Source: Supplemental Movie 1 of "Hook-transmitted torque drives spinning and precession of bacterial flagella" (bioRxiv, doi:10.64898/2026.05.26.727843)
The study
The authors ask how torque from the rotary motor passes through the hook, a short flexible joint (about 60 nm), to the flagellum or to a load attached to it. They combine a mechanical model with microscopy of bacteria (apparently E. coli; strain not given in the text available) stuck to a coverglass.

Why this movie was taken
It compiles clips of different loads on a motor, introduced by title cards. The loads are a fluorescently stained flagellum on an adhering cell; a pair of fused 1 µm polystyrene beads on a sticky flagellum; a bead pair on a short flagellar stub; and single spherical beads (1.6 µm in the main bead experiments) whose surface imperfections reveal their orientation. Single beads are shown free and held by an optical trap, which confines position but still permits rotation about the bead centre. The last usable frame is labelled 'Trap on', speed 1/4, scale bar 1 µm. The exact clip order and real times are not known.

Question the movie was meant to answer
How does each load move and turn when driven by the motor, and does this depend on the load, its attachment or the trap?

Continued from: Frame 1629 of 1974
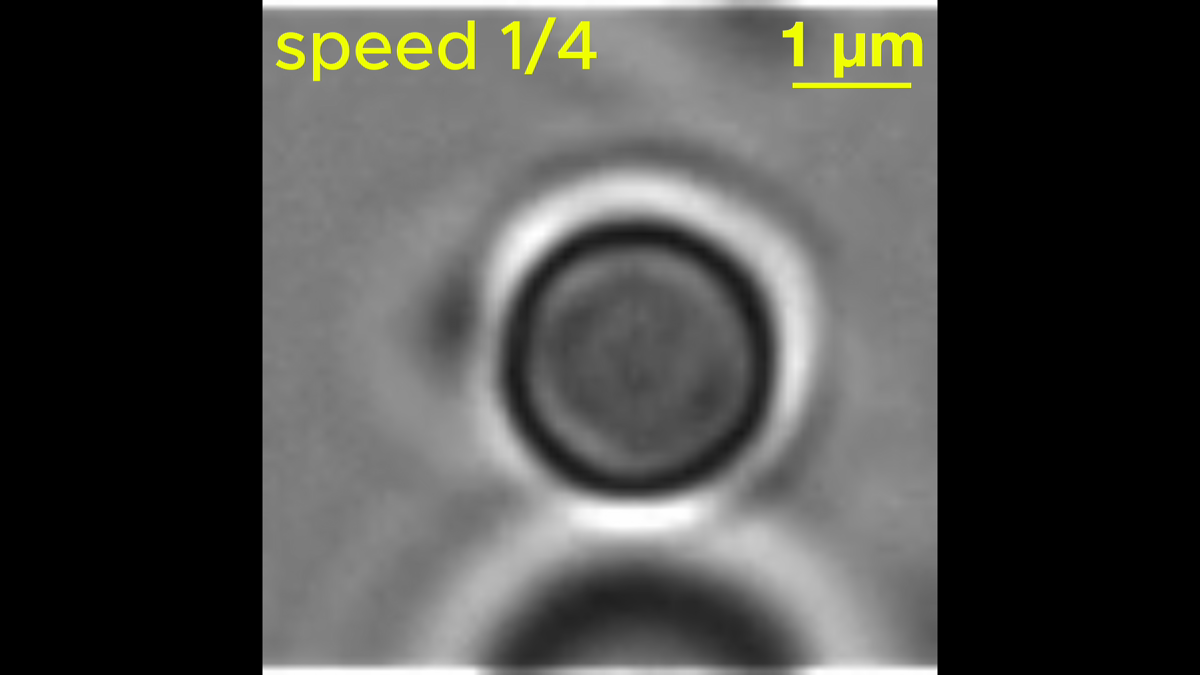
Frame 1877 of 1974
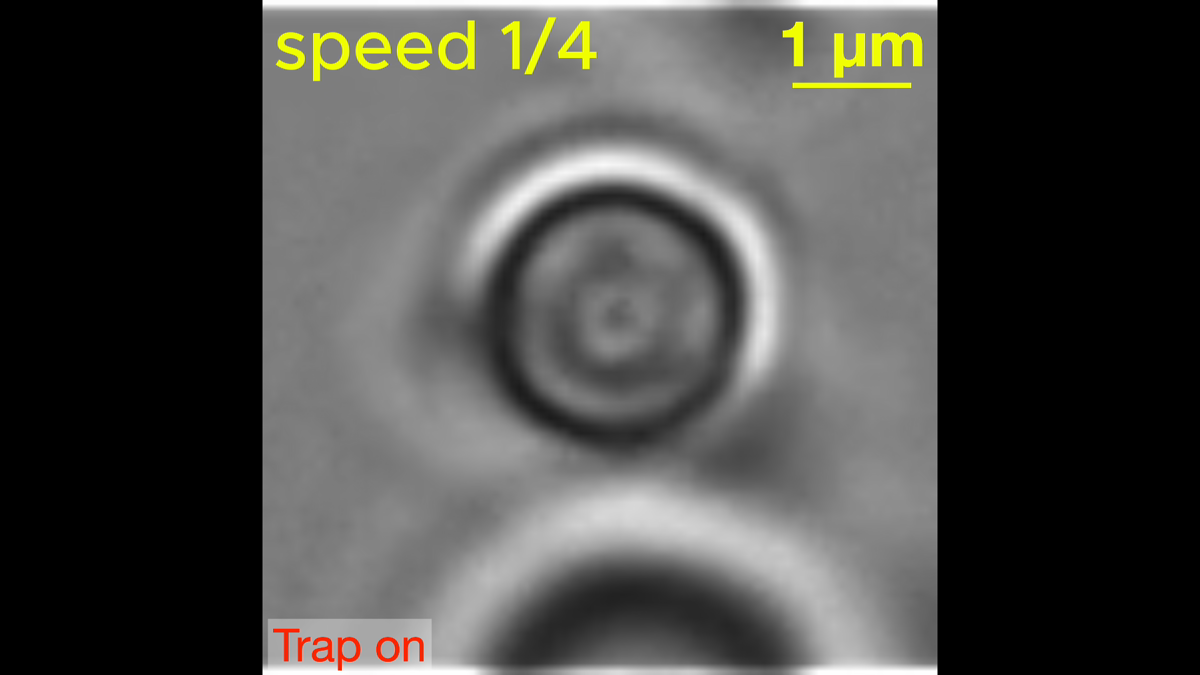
The motor first keeps driving its load around the stuck cell, then the optical trap suppresses that precession. The free particle makes about two more counterclockwise circuits, its path reaching 1.6 to 2 µm across. Once trapped, its centre stays within about 0.2 µm of a point some 0.4 µm off the orbit's middle.

While free, its centre is brighter on one side of the orbit and darker on the other, but in the trap it looks intermediate. Height therefore follows orbital position, as an inclined orbit would produce.

The trapped particle is not still. Its centre moves round a tiny loop, mostly counterclockwise, and the bright swirl at its middle and the slight facets of its rim return to similar poses about every 13 frames. A stalled motor would leave only irregular jitter, so the motor is probably still spinning the load in place, about eight turns so far. The free particle's small loops came at a similar pace, which suggests that the trap removes the precession and leaves the spin. For this the hook must keep bending as it turns.

Dark patches now visible on opposite sides, almost 3 µm apart, support one cell lying beneath.

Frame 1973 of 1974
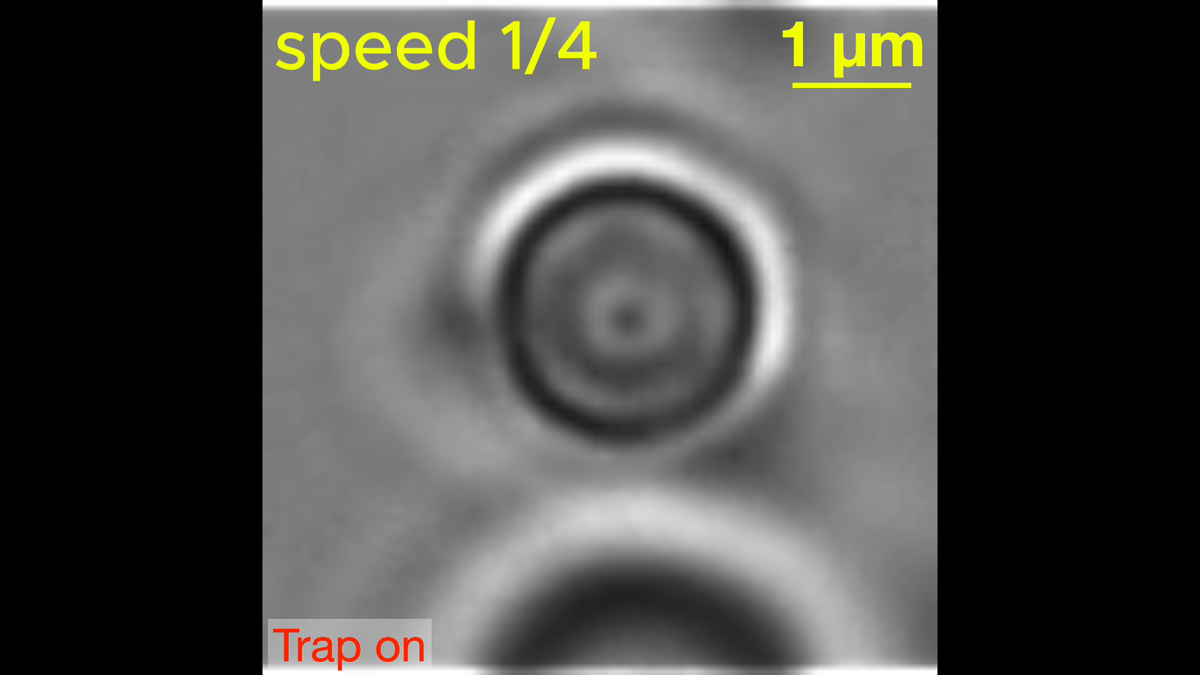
The motor's load is still moving within the trap, so the motor has not stalled. The particle shifts about 0.15 µm sideways and its flattened edge moves round its rim while its centre dulls; then it moves on, brightens in the middle and returns to nearly its starting place and look. The whole spread is only 0.2 to 0.3 µm, far short of the free orbit of 1.6 to 2 µm.

This small circuit repeats with the same beat as before, about every 13 frames, making seven or so cycles until the movie ends. The motor is therefore probably turning the load nearly in place while the hook flexes to let it do so. When much the same pose comes back, it is the next turn arriving; nothing shows the particle dwelling at a favoured angle.

Tilt rearranges the rings and facets as it turns, and each turn is caught in only a few poses, so the exact speed is uncertain, and the sense, probably counterclockwise from the centre's loop, is less sure than the repetition. The movie ends with precession suppressed and spin persisting.

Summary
The flagellar motor turns a short hook, which passes torque to a filament or attached load while the cell body stays stuck to glass. Times are movie frames, because clips are slowed differently. In frames 97–361, a stained filament precesses about half a turn counterclockwise around a nearly fixed pivot while its helical waves keep changing phase, so it also spins. In frames 449–689, a bead pair, presumably on a sticky filament, makes about 1.75 counterclockwise orbits 1.6 µm from a point over the cell and wobbles about eleven times per orbit. On a short stub (773–929), a pair circles at only about 0.4 µm, about seven turns, its axis locked to the orbit. A large angular particle (1013–1377) circles at about 0.55 µm, showing one face cycle per orbit every 27 frames; from about 1165 the trap holds it and the cycle goes on every 21 frames. A second particle (1465–1973) orbits counterclockwise at about 0.8 µm, every 60 frames, with small loops; from about 1765 the trap stops the orbit, but a wobble every 13 frames persists. The hook thus flexes as it turns when the load is free to spin, and turns bodily with the load when it is not.

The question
The movie largely answers this. Two kinds of motion are distinct. The filament, the pair on a longer link and the second particle precess slowly and spin faster (97–361, 449–689, 1465–1763); the stub-held pair and the large particle turn once per orbit (781–929, 1017–1161). The trap removes the orbit and leaves repeated turning for both particles (1165–1377, 1765–1973), so even a "rigid" load can spin through the hook once held away from its orbit. The titles assign angular particles to both modes, so shape alone is not decisive. Contact of the load with the cell probably decides, because in other bead assays a bead blocked by the surface cannot spin about the tilted flagellar axis (PMC9133114); contact itself is not visible here. Spin of the filament is seen only as phase jumps, so its rate and sense stay unknown, and spin rates of the other loads are approximate because each turn is caught in only a few poses.

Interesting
1. Every load goes round counterclockwise as viewed (97–345, 449–681, 781–925, 1017–1161, 1465–1763), with no reversal in any clip. The motors may be locked or strongly biased in one direction; heavy load is also known to inhibit switching (PMC8440544). Confidence is moderate for the shared sense, weaker for the stub, where steps are large, and low for the cause. Comparing wild type with a *cheY* deletion under the same loads would separate the two.

2. The large particle cycles about a quarter faster in the trap (21 frames) than when free (27 frames) at the same playback speed. Being held off its orbit may free it from rubbing on the cell or glass. Confidence is moderate for the change and low for the cause, since laser warming or an extra stator unit would look alike. Varying trap height and laser power on one motor, with repeated release, would test this.

3. The bead pair wobbles about eleven times per orbit (449–681), but the second particle loops only about three times (1465–1763). If the hook delivers equal torque along both axes, drag sets the ratio: a long pair far out resists sweeping much more than spinning, a rounder particle close in less so. Confidence is moderate for the difference and low for the cause. Changing bead size and link length on otherwise identical cells, with faster imaging, would test whether the ratio follows drag.

